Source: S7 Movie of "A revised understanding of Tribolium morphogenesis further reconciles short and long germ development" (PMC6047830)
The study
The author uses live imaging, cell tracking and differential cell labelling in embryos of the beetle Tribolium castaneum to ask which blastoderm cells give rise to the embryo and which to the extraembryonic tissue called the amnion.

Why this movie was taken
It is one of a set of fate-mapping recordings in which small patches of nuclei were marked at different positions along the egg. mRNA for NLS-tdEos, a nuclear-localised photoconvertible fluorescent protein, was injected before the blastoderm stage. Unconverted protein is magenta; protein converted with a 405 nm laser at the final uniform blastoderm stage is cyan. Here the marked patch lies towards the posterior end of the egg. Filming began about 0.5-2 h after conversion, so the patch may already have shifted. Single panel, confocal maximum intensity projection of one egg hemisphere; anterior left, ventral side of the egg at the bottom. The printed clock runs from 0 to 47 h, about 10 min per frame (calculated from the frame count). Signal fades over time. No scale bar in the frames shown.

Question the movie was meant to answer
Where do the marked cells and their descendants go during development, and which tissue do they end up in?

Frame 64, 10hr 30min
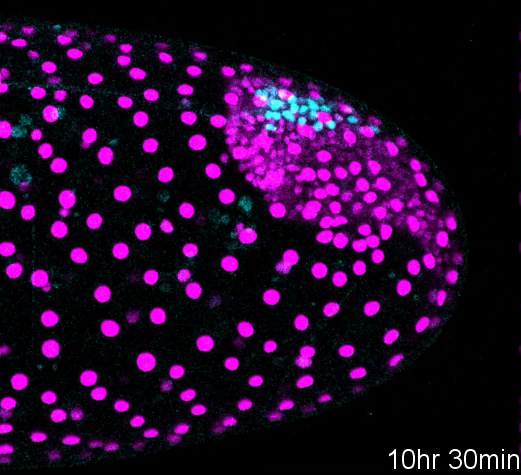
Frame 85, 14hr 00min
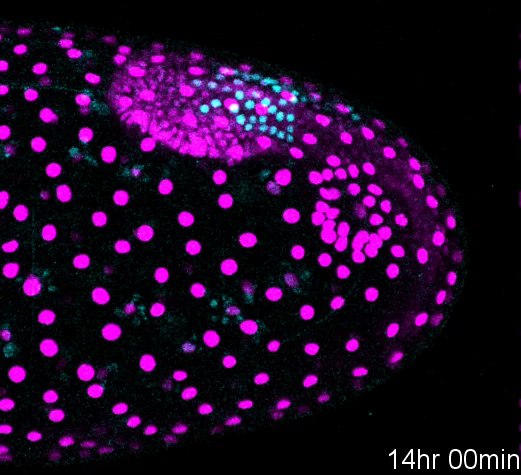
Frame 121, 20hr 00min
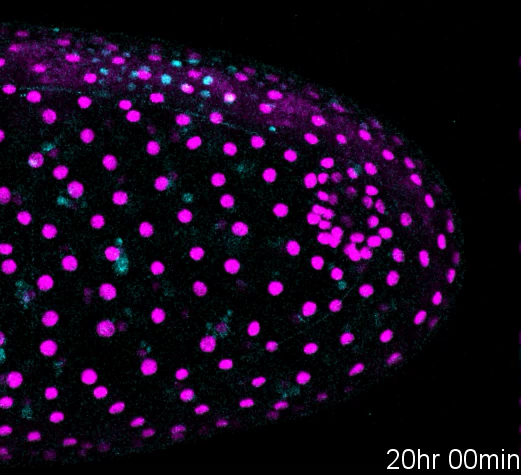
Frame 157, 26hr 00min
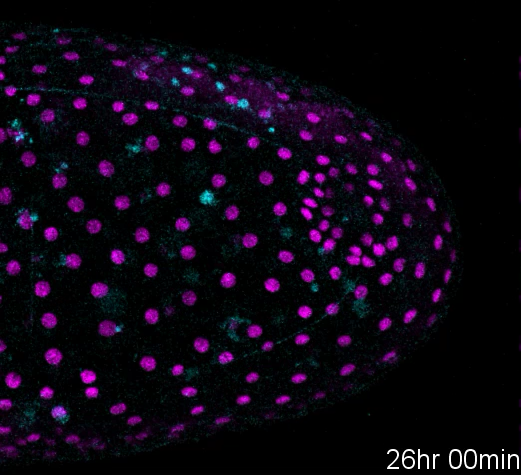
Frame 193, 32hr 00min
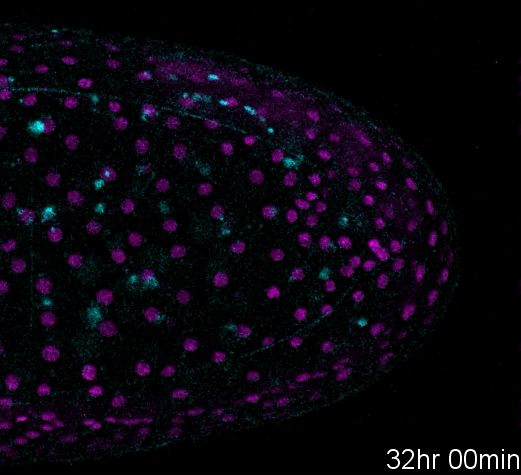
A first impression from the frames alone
The marked lineage appears to reverse its order relative to the germband tip between extension and retraction. Seen: during extension (about 12:00-18:40) unconverted tissue lengthens ahead of the marked cells, leaving them well behind the tip. During retraction the end passes most of the resolvable marked nuclei. From 41:30 a blurred converted patch lies at, or just beyond, the dense tissue's end and follows it to 47:00. Inference: cells fixed in the embryonic epithelium should keep their order relative to the tip. The reversal therefore favours a separate sheet (amnion) sliding over the germband and then being gathered at its end. The late patch could instead be a hidden terminal subset of the lineage.

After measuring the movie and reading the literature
Retracting embryo tip overtakes a few labelled cells
As the beetle embryo shortens, its rear end passes at least two labelled cells in one embryo, and labelled signal later gathers at that end, where the original paper already reported these cells moving towards the hindgut.

What cannot be tested comes first. This is one embryo in projection, so the layer of each nucleus is not measurable, and 0 of 3 other movies opened can test a repeat.

The marked cells come from near the posterior pole. In germband extension the embryo's rear end runs ahead of them: the median gap grows from 118 to about 180 px between f71 and f111, and the nearest marked nucleus is still about 70-85 px behind at f95-119.

In retraction the rear end comes back. Of 20 linked nuclei, 9 came within 20 px of the tip. Two were clearly passed: they moved -8 and 2 px while the tip moved 35 and 55, ending 22 and 30 px beyond a strict edge. The last frames of the second may follow a serosal nucleus, but it is already beyond at f223-227. The other 7 were lost at contact, and one of them was carried along with the tip. Detections beyond the tip exceed a control band at f196-215 (22 against 4) but not at f216-240 (25 against 20). Drift is at most 3 px and the file has no jumps. The reversal is therefore real for two nuclei and not shown for most. Slippage between layers is also local: near arc 250 the marked nuclei and germband move alike until about f188.

From f239 specks appear near the tip, and from f249 a converted patch follows it to the end. It lies inside the faint tissue edge but outside the densest tissue. Integrated signal falls to 5.5k at f239 and returns to 30k, so most of the patch has no visible source; the two passed nuclei were not followed into it.

My favoured reading, inferred, is that part of the clone is outer epithelium, the putative posterior amnion, slipping over the germband and gathered at its end. Hidden clone cells already in terminal tissue may supply much of the patch. Because the tip is a fold (Fig 6), reversed order proves neither a free sheet nor an extraembryonic fate.

The source paper reports the main event from this movie: posterior condensation towards the hindgut, possible contribution to it, and an unresolved fate. S3 Fig shows this embryo with a section placing converted signal at and within the germband end. Hilbrant et al. describe amnion joining serosa during retraction. Only the measured passing of two nuclei is additional, so interest is low.

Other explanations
(1) Two subsets: a few nuclei are outer amnion that is passed, while the late patch is mainly clone cells hidden deeper or on the far side, already in terminal or hindgut tissue; about 30%. For: signal dip and return; edge nuclei sink from view f95-110; signal within the germband end in S3 Fig; the 2 crossing nuclei were not followed into the patch. Against: specks near the tip precede the patch; none of the visible marked spots was at the tip at f95-119 (nearest 69-85 px). (2) Late patch is autofluorescence or dying-cell debris, about 8%. For: yolk bodies in the converted channel also brighten (64 to 100-112, f213-261); no unlabelled control. Against: coherent shape tracking the tip, control windows lower from f259 (0.3-7k v 30k). (3) Drift, gain or splice artefact, under 2% (yolk background steady at 5-6).

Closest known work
Nearest: PMC6047830 (opened, passages and figures): same movie and embryo, posterior condensation of marked dorsal epithelium towards the hindgut, with a section, fate declared unresolved. Left as new: only the measured passing of 2 of 20 tracked nuclei by the tip. PMC4786423, Hilbrant et al. 2016 (opened, passages): the amnion progressively apposes to the serosa during retraction as a bilayer, leaving only a dorsal rim discernible; consistent with amnion held near the serosa, but no posterior clone was followed. PMC3828757 and PMC4117572 (search only; not opened). Searches found no later paper resolving the posterior clone's fate.

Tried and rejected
Passing of most nuclei: not upheld, 2 of 20. Pooled detections beyond the tip as support at f216-240: no better than the control band, 25 v 20. Drift or splices: rejected. Steady slippage throughout retraction: rejected. Patch wholly beyond the embryo: rejected. Tracing the patch to earlier nuclei: failed. S4 as autofluorescence control: unusable. Automatic tip near f63 and late spot counts include false detections and were not used.

